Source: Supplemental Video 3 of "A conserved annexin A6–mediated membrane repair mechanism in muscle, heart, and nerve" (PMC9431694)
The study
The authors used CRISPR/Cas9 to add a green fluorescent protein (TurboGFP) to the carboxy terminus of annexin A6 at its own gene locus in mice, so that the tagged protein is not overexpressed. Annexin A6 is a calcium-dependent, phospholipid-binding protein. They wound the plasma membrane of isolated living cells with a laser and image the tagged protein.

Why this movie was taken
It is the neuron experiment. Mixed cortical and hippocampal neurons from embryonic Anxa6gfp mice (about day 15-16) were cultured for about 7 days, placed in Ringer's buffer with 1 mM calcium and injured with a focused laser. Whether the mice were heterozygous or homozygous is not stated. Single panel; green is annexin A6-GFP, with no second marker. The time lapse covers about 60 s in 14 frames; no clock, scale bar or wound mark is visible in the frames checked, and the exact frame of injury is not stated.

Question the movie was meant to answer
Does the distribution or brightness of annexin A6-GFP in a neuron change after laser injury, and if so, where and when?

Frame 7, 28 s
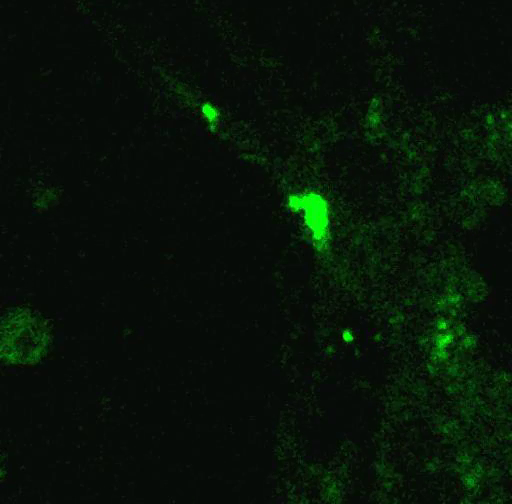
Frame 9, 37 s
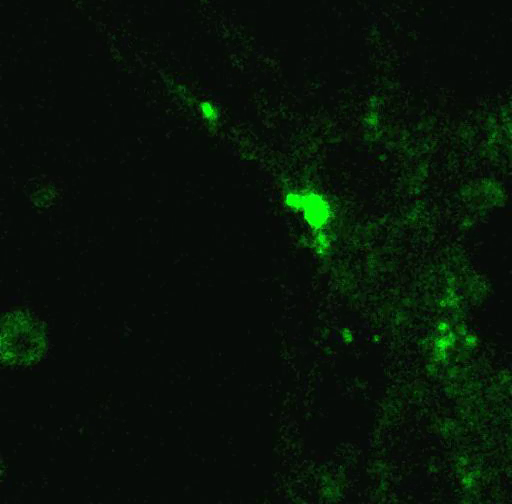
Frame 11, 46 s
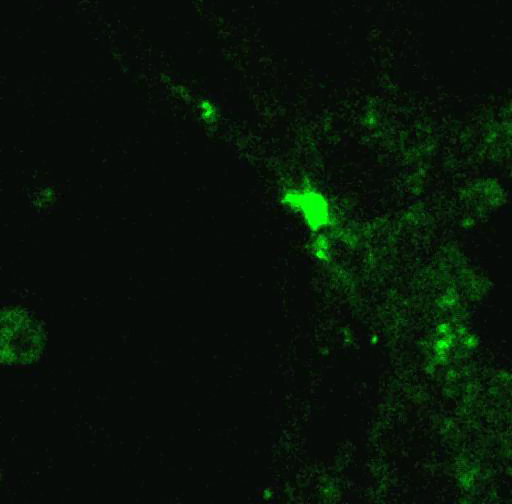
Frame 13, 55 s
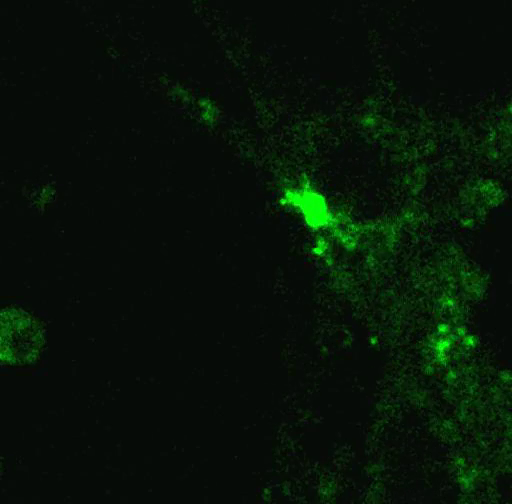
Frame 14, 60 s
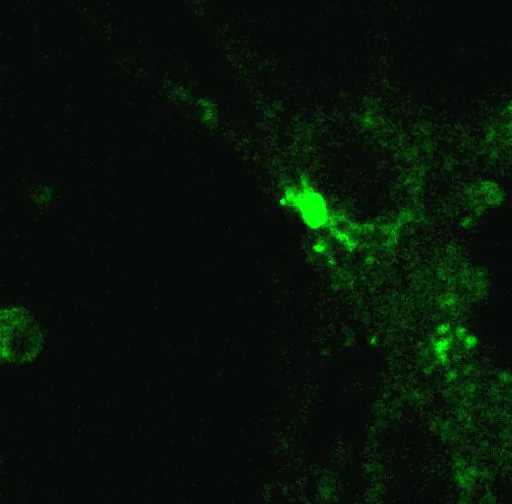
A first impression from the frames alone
Delayed second wave of annexin A6 onto linked internal strands, about 40 s after the cap forms. Frames: the cap is present by 5 s, but clear signal inward of it appears only at 46 s. It becomes a strand at 51 s, a grainy mesh at 55 s, and a bright strand plus a curved band with a branch at 60 s. The band hugs the wound side of the dark region and still seems to be extending at the end. Knowledge: calcium crosses a cell body in seconds, and annexin A6 can bind acidic phospholipids on any cytoplasm-facing membrane. Inference: the delay is too long for simple calcium spread from the first breach. A second step may be needed, such as calcium release from stores, a renewed leak, exposure of acidic lipid on endoplasmic reticulum or outer nuclear envelope, or inward movement of cap membrane. If real, the neuron would have a plasma membrane phase followed by an internal membrane phase. Focus drift is the main rival, because other spots fade over the same period.

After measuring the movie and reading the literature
Late annexin A6 strands inside a wounded neuron
In the last four frames of one wounded neuron, a repair protein lights up branching strands reaching from the wound plug to the edge of the probable nucleus, but the focus is also shifting, so it is not certain that these strands are newly formed.

First, what is missing: this is 1 of 1 neuronal cell body in one focal plane, with no membrane or calcium marker and no repeat. The focus checks that could be run went against the finding.

After the laser hits, annexin A6-GFP forms a bright cap on the cell-body edge by the second frame. The first reader saw a later event, in which strands reach inward from the cap and curve around the wound-facing side of a dark, probably nuclear region.

The signal is there. The strand region rises from about 20 counts before frame 8 to 104 in frame 14, the curved band from about 20-25 to 62, and its branch from about 20 to 53. Gain is greatest beside the cap and falls to about zero by 75-120 pixels, with a smaller rise again near 135-165 pixels. This exceeds noise, and a whole-frame brightness artefact would not be local.

Three parts of the description weaken. The start is gradual: strand and branch already climb at frame 8, although the strand doubles between frames 10 and 11. It does not spread cleanly outward, because the far branch brightens as early as the near strand, and a faint border was visible from frame 1. The time is insecure: the published panel labelled 60 s matches frame 7, nominally 28 s, and has no strands. Either the panel is mislabelled or the strands come after 60 s. Methods give no interval for neurons.

Focus is the serious rival. From frame 7-8 one isolated spot vanishes while its neighbour appears, the dendritic spot fades, and the background decorrelates. Regions shift by different amounts, so the cell may also be deforming or tilting. A single plane cannot separate arrival of protein from arrival of the structure in focus.

I favour late labelling near the wound, distorted by focus change (about 50%), narrowly over focus or deformation alone (about 40%). The membrane and cause are untested. In one other neuron, protein added outside labels looped strands at the wound together with the GFP, compatible with torn or folded plasma membrane. Nothing requires a second calcium trigger; slow growth, as the cap shows, would do.

The paper reports only a persistent cap. Nearest known work: annexin A6 binding intracellular vesicles under ionophore and annexin A6-labelled filaments in laser-wounded muscle caps. What is left as new is the late strand pattern in this one neuron; a distinct nuclear-envelope or ER phase gets about 10%. Repetition is untestable: 0 of 5 other movies shows a wounded neuronal cell body.

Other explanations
1. Focus drift or cell deformation bringing an already labelled part of the cap and perinuclear rim into the plane (about 40%). For: simultaneous loss and gain of spots elsewhere; correlation decay to 0.68; non-rigid shifts of 2-6 px; the dark region dimming; near and far ends rise together; border faintly visible from frame 1. At roughly 0.055 um/px (from the Fig. 4D bar, inference) the structure is only about 5-6 um long, so about a micron of axial movement could matter. Against: gain is concentrated at the wound and exceeds distant changes; the regions below and right of it changed about 1.6-fold, the strand about fivefold.

2. Cap extension or torn plasma membrane pulled or folded inward, with no new membrane class (a sub-form of the best explanation, about half of it). For: continuity with the cap, cap splitting and spikes in f10-14, and Fig. 8A. Against: the band follows the border of the dark region.

3. A distinct second phase on endoplasmic reticulum or nuclear envelope after a separate calcium trigger (about 10%, also inside the best explanation). For: the border-hugging shape and the delay. Against: no marker, no calcium signal, gradual start at f8, no outward front.

4. Laser-induced autofluorescence, image compression or saturation spread (under 10%). Against: the strand is not saturated, appears many frames after injury and has fine structure. No wounded untagged neuron was found in the figures or movies seen.

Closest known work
NEAREST, PMC10241516 (opened, passages read): on ionomycin, full-length annexin A6 moves from cytoplasm to plasma membrane and intracellular vesicles, some CD63-positive, in U-2 OS cells. Same: calcium-driven binding to internal membranes. Differs: ionophore, vesicles rather than strands, no laser wound, not a neuron, no second phase. What would be left as new: strand-like labelling beside the probable nucleus of 1 wounded neuron, after the cap.

PMC7409186 (opened, passages read): laser-wounded human myotubes; annexin A6-GFP goes to plasma membrane within seconds, is released from about 20 s, then concentrates in a cap. Electron microscopy shows a tangle of membrane filaments, seen as extensions of the sarcolemma and labelled by annexin A6, over intracellular vesicles; label was rare in deeper cytoplasm. Same: staged behaviour and labelled filaments at a wound. Differs: filaments form the outer cap, and the authors argue annexin A6's low calcium sensitivity favours plasma membrane over deep vesicles, which speaks against a deep internal phase.

PMC5696365 (opened, one passage): annexin A4/A6 at wound edges in cancer cells; annexins bind plasma and intracellular membranes in general. No internal second wave in the passage seen.

PMC9431694 (source, opened): cap only.

PMC12103342, PMC9527316 and PMC12807876: openings or abstracts in search results only, not opened.

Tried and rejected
- Global brightness change or contrast step: whole-frame mean flat.
- Repeated or spliced frames: consecutive far-field correlation steady at 0.95-0.97.
- Pure rigid sideways drift: shifts are only 2-6 px and differ between regions, too small to make a strand about 100 px long.
- Outward-moving front: the thresholded kymograph jumps from 25-26 px to 72 and then 116 px at threshold 50, and the far end brightens as early as the near end, so no speed is quoted.
- A uniform focus step: fine texture falls at the top (8.1 to 5.6), dips and recovers at right (8.8, 7.3, 8.5) and rises in the left bleb, suggesting tilt, deformation or mixed heights. This does not exclude focus change at the wound.
- Calibrating the frame interval from the figure: conflicting, left open.
- Could not be run: z-stack, membrane or calcium marker, second cell body, untagged control.

